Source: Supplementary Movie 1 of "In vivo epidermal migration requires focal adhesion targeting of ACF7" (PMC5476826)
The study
The authors grow skin-like organoids from cultured mouse keratinocytes on decellularised dermis, graft them onto nude mice, wound the grafts, and test what ACF7, a protein that binds both microtubules and F-actin, does in epidermal cells.

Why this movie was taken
It is the wild-type (WT) recording, made for comparison with a matching movie of ACF7 knockout cells. The keratinocytes carry a lentiviral histone H2B fluorescent fusion that marks nuclei (H2B–RFP in the text and methods; one figure legend says H2B-GFP), shown here in greyscale. Only labelled nuclei are visible, not cell outlines. The grafted skin was wounded and imaged in the living mouse by multiphoton microscopy. Single panel, labelled WT; one frame per minute for 30 min, clock at top left. No scale bar is shown, and neither the wound edge nor the direction of the wound is marked in the supplied frames.

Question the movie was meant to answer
How, if at all, do wild-type epidermal cells move in wounded skin over half an hour, in terms of speed, direction and coordination between cells?

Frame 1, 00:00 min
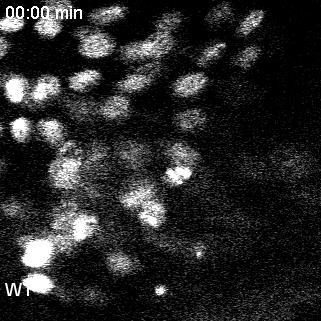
The system is the epidermis of a grafted, wounded skin organoid, in which keratinocytes must crawl over the wound bed to restore the barrier. In migrating keratinocytes generally, actin pushes the front forward, integrin adhesions grip the matrix, and microtubules guided along F-actin help those adhesions disassemble so the cell can advance. ACF7 links the two filament systems, and these wild-type cells, which have it, set the baseline for the knockout. H2B reports only chromatin, so each nucleus stands in for its cell body; protrusions, adhesions and cell junctions are invisible.

At time zero the cells form a populated region beside an area almost without labelled nuclei, which could be open wound but could equally be unlabelled or out-of-focus tissue. In one part of the population, many nuclei are oval with roughly parallel long axes, so these neighbours probably share a stretch or polarity, though alignment alone does not prove migration. Elsewhere nuclei are rounder, blurred and overlapping, consistent with cells at several depths. Brightness probably varies with reporter expression and depth. A few small, compact bright bodies may be condensed nuclei of dying cells or debris. Speed, direction and coordination cannot be judged until the nuclei are followed over time.

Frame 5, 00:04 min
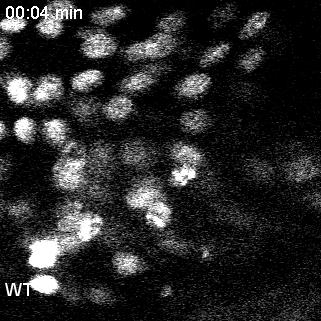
The epidermal cells are being displaced together, steadily from minute to minute, toward the sparsely labelled side. Every nucleus I can follow shifts that way while neighbours keep their order. The shift is about a tenth of a nuclear length in the region of aligned oval nuclei and roughly twice that in the rounder, overlapping population, so the tissue shears slightly. If nuclei are about 10 µm long (a guess, without a scale bar), that is roughly 0.2–0.5 µm/min. That is fast for living skin: basal keratinocytes near a mouse scratch wound crawl at a median of about 0.05 µm/min (PMC7723264).

Active crawling is therefore not shown. The small compact bodies travel as far as the nuclei near them, so they are either carried by a moving sheet or the whole graft is drifting or relaxing under the objective. The uneven shift argues against purely uniform stage drift.

The tissue also shifts in depth: one compact body loses more than half its brightness while faint nuclei become clearer in the sparse area. At least part of that area is thus nucleated tissue rather than open wound.

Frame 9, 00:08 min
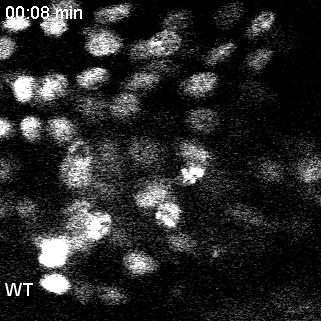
The epidermal cells keep moving as one cohesive sheet in the same direction and speed up from minute to minute, with no sign of neighbours swapping places or turning back. Their speed is graded across the tissue: nuclei in the aligned oval region advance roughly 0.15–0.2 of a nuclear length in four minutes, those among the rounder cells about 0.3, and the cells farthest from the aligned region up to about 0.4. With the same guessed 10 µm nucleus, that is about 0.4–1 µm/min, faster than in the first four minutes. Intact junctions probably spread this shear over many cells, so none has to break contact.

The faint nuclei in the sparse region advance too, at a rate similar to cells behind them, so the population is not closing a gap there; that region is being carried or is migrating with it. The small compact bodies still match their neighbours' pace while fading, one almost out of sight, as nuclei near them brighten, so the depth in focus is still changing. A rigidly turning graft should also send leading and trailing cells in opposite sideways directions, which I do not see. A slowly deforming graft explains the gradient and the depth change together; traction by crawling cells remains possible.

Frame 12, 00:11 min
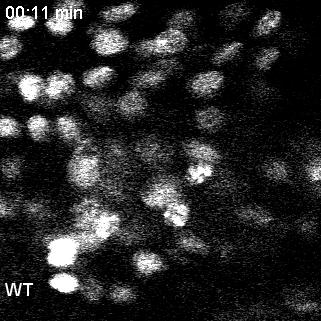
The epidermal cells keep advancing in the same direction, faster again, and the tissue now moves somewhat more nearly as one block. Nuclei in the aligned oval region travel about 0.2 of a nuclear length in three minutes, while most of the rounder population covers about 0.25 and a few of the farthest cells about 0.3. With my guessed 10 µm nucleus, that is roughly 0.6–1 µm/min. The slower region has gained most, so the shear per minute is about a third weaker than at 8 min, though it has not gone.

Overlapping nuclei, probably at different depths, stay in register, so layers show no obvious sliding. More nuclei enter from the rear without a gap opening, meaning the cells behind follow too. Nuclei at the far edge of the rounder population go on brightening as the compact bodies fade further, so sideways travel and a change of depth run together. Desmosomes and adherens junctions could couple cells this tightly, but so could a moving dermis carrying everything. Without a fixed dermal landmark, active migration and graft drift remain inseparable.

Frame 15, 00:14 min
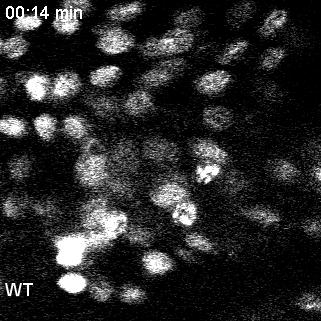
The epidermal cells continue as a cohesive sheet, advancing at every minute without stopping, reversing or trading neighbours. Over three minutes, aligned oval nuclei travel about 0.2 of a nuclear length, the middle of the population about 0.25 and the cells farthest from the aligned region about 0.3, about 0.6–1 µm/min with my guessed nucleus. Pace is thus similar to the last interval, and the remaining shear holds at nearly the same strength.

A rigidly rotating graft should also send leading and trailing cells in different sideways directions, but I see none of that, so shear within the tissue fits better. Leader-like pull passed through junctions could cause it, as could a stretching dermis. Several nuclei beyond and beside the rounder population have come up from near-background to clear outlines since the start, while the compact bodies have almost vanished. The tissue is therefore still moving through the focal plane as it slides, which favours carriage of the whole graft.

Two nuclei with coarse, patchy H2B keep that texture while being carried along; compacted chromatin is possible, but neither divides nor fragments. The brightest nucleus develops a deeper waist without separating, probably because an overlapping nucleus came into focus.

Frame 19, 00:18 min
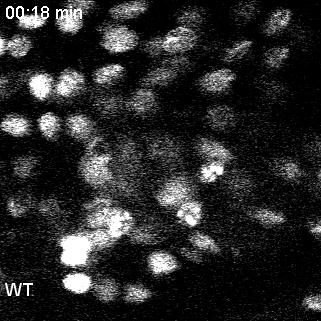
The epidermal cells come almost to a halt together, and abruptly. They keep the same direction and the same neighbours, but the first minute runs at full pace, the second at about half, and the last two at about a quarter or less. Over four minutes, aligned oval nuclei cover about 0.13 of a nuclear length and the cells farthest from them about 0.17. With my guessed nucleus, the pace drops from roughly 0.7–0.9 µm/min to about 0.2 µm/min.

Cells crawling independently would be expected to slow at different times, yet nearly every nucleus falls to half its speed within the same minute or so, whichever region it lies in. Such a shared stop implies a shared mechanical cause: tension passed through junctions, or a graft whose drift or relaxation has ended. The depth change tells the two apart somewhat. Most nuclei that had been growing brighter level off at about the same time as the sideways motion ends, as expected if the whole tissue had been moving relative to the focal plane and then stopped. I now favour that reading, although crawling may be hidden beneath it.

The two patchy nuclei remain single, and the brightest one keeps its waist without separating.

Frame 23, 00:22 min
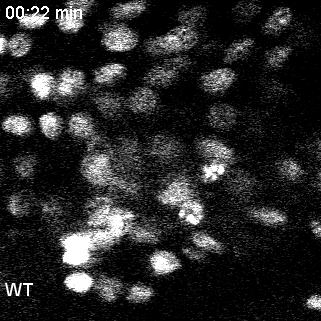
The epidermal cells are nearly at rest, continuing the slow pace reached after the abrupt slowdown. Over four minutes most aligned oval nuclei advance only about 0.03 of a nuclear length and the cells farthest from them about 0.06, roughly 0.1–0.2 µm/min with my guessed nucleus, about a third or less of the average over the previous four minutes. Neighbour order persists, but the heading does not quite: the aligned nuclei now move about as far sideways, toward their own side of the tissue, as forward. Only a trace of the speed gradient remains.

A small, slow remainder shared by both regions fits a graft settling after handling or slow tissue recoil. Crawling cells whose traction is balanced by rising tension behind them could also produce it, but I find this less likely.

The two patchy nuclei remain undivided, each with several discrete bright spots. Mouse nuclei gather pericentromeric heterochromatin into compact chromocentres (PMC4617904), so these may be ordinary interphase nuclei. Sharply outlined neighbours look smoother, however, so unusual compaction is not excluded.

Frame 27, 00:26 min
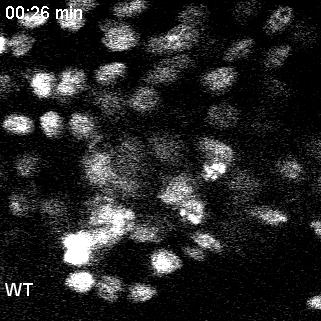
The epidermal sheet is now almost stationary, and no cells break away to keep advancing. Over four minutes, nuclei in both the aligned and rounder regions shift only about 0.02–0.06 of a nuclear length, at most roughly 0.15 µm/min with my guessed nucleus. Most of them now creep at least as much sideways, toward the aligned side, as toward the sparse side, so the forward advance has essentially ended. The shifts are close to what I can measure, so the speed gradient is no longer dependable.

The aligned nuclei keep their oval shape and shared orientation although motion has nearly stopped. Their alignment therefore does not depend on ongoing displacement and probably reflects standing tension or tissue architecture. Neighbours neither crowd together nor separate, so I see no local jam or barrier halting the cells. A graft settling toward mechanical equilibrium still fits best; a pause in collective crawling remains possible.

The two patchy nuclei stay compact and undivided. Their bright spots vary in clarity from minute to minute, probably through focus and noise, so chromocentres remain a reasonable reading, though a dying cell is not excluded.

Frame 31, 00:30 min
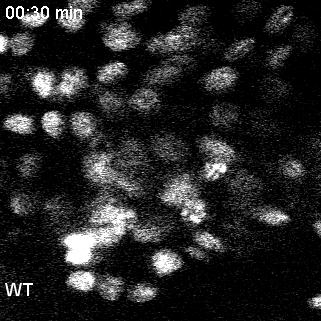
The epidermal sheet stays almost at rest. Nuclei creep only about 0.02–0.06 of a nuclear length, mostly in the original direction, over four minutes, at most about 0.15 µm/min with my guessed nucleus. That is close to the measurement limit, and neighbours keep their order, so the near-rest phase now spans more than ten minutes and no cell resumes crawling by itself.

Summed over the half hour, the aligned cells advanced slightly less than one nuclear length and the farthest cells about one and a half, in one main direction. The motion began slowly, sped up to about the 12th minute and stopped abruptly just after the 15th. Coordination is the firmest result. Its cause is not settled. A moving graft explains the shared stop and the depth change that ended with it; junction-coupled cells losing traction together could explain the stop, but less easily the depth change. Dermal landmarks would help separate these.

The two patchy nuclei keep their bright clumps without dividing or breaking apart, which is compatible with interphase chromocentres. ACF7's contribution cannot be read from wild-type cells alone.

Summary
Epidermal keratinocytes close wounds as sheets. In other work, actin protrusion and integrin adhesions generate traction, junctions share it, and ACF7 guides microtubules along F-actin to adhesions so that these can turn over (PMC5458510). Here only the H2B-marked nuclei are visible.

The cells kept their neighbours and moved together toward the sparsely labelled side. From 00:00 to 00:08 they sped up, and the rounder population advanced about 1.6–1.9 times as far as the aligned cells. From 00:08 to 00:15 everything moved fastest, near 0.6–1 µm/min if nuclei are 10 µm long (a guess). Nearly all cells then lost most of their speed within about two minutes, and the sheet only crept from 00:17 to 00:30. Net advance was roughly 0.75–1 nuclear length in the aligned region and 1.1–1.6 in the rounder one. No cell visibly divided or changed neighbours. Carriage by a moving, deforming graft explains most of this best; collective traction may be hidden beneath it.

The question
The movie answers this partly. Direction and coordination are clear: all nuclei I can follow move the same way in preserved order. Speed is clear only in relative terms, because there is no scale bar. Shear across the tissue, without opposite sideways motion, rules out a purely rigid shift or rotation. Active migration is unproven. With my guessed scale, the peak is more than ten times the median of about 0.05 µm/min for basal cells near mouse scratch wounds (PMC7723264), and the stop is shared. Movement toward the wound cannot be confirmed because its edge is unmarked. In the study's knockout recording, nuclei shift less than a tenth of a nuclear length in 30 min, which fits a need for ACF7. But these are single recordings, and if the wild-type graft was carried, the contrast overstates the difference in crawling.

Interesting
Sideways travel and depth change ended together. Compact bodies faded and nuclei on the sparse side brightened two- to threefold until about 00:13–00:15, then most levelled off as the sheet stopped. I am confident of the coincidence and fairly confident that tissue moved relative to the focus. The recording of knockout cells carrying ACF7-Y259F also shows a shared shift and refocusing that ends within about seven minutes. Z-stacks with dermal collagen (second harmonic) as reference would separate carriage from crawling.

Nuclear long axes fan out: the aligned cells tilt one way, and several elongated nuclei beyond the rounder population tilt the other, both oblique to the motion. The pattern persists after the stop, so it may record tissue tension or curvature. I am moderately sure of the pattern, not of its cause. Laser-cutting junctions and imaging F-actin would test it.

Two nuclei keep coarse H2B clumps throughout. Interphase chromocentres are likely, but sharply outlined neighbours look smoother, so stalled mitosis or early death remains possible; confidence is low. Longer imaging, then phospho-histone H3 and cleaved caspase-3 staining, would decide.

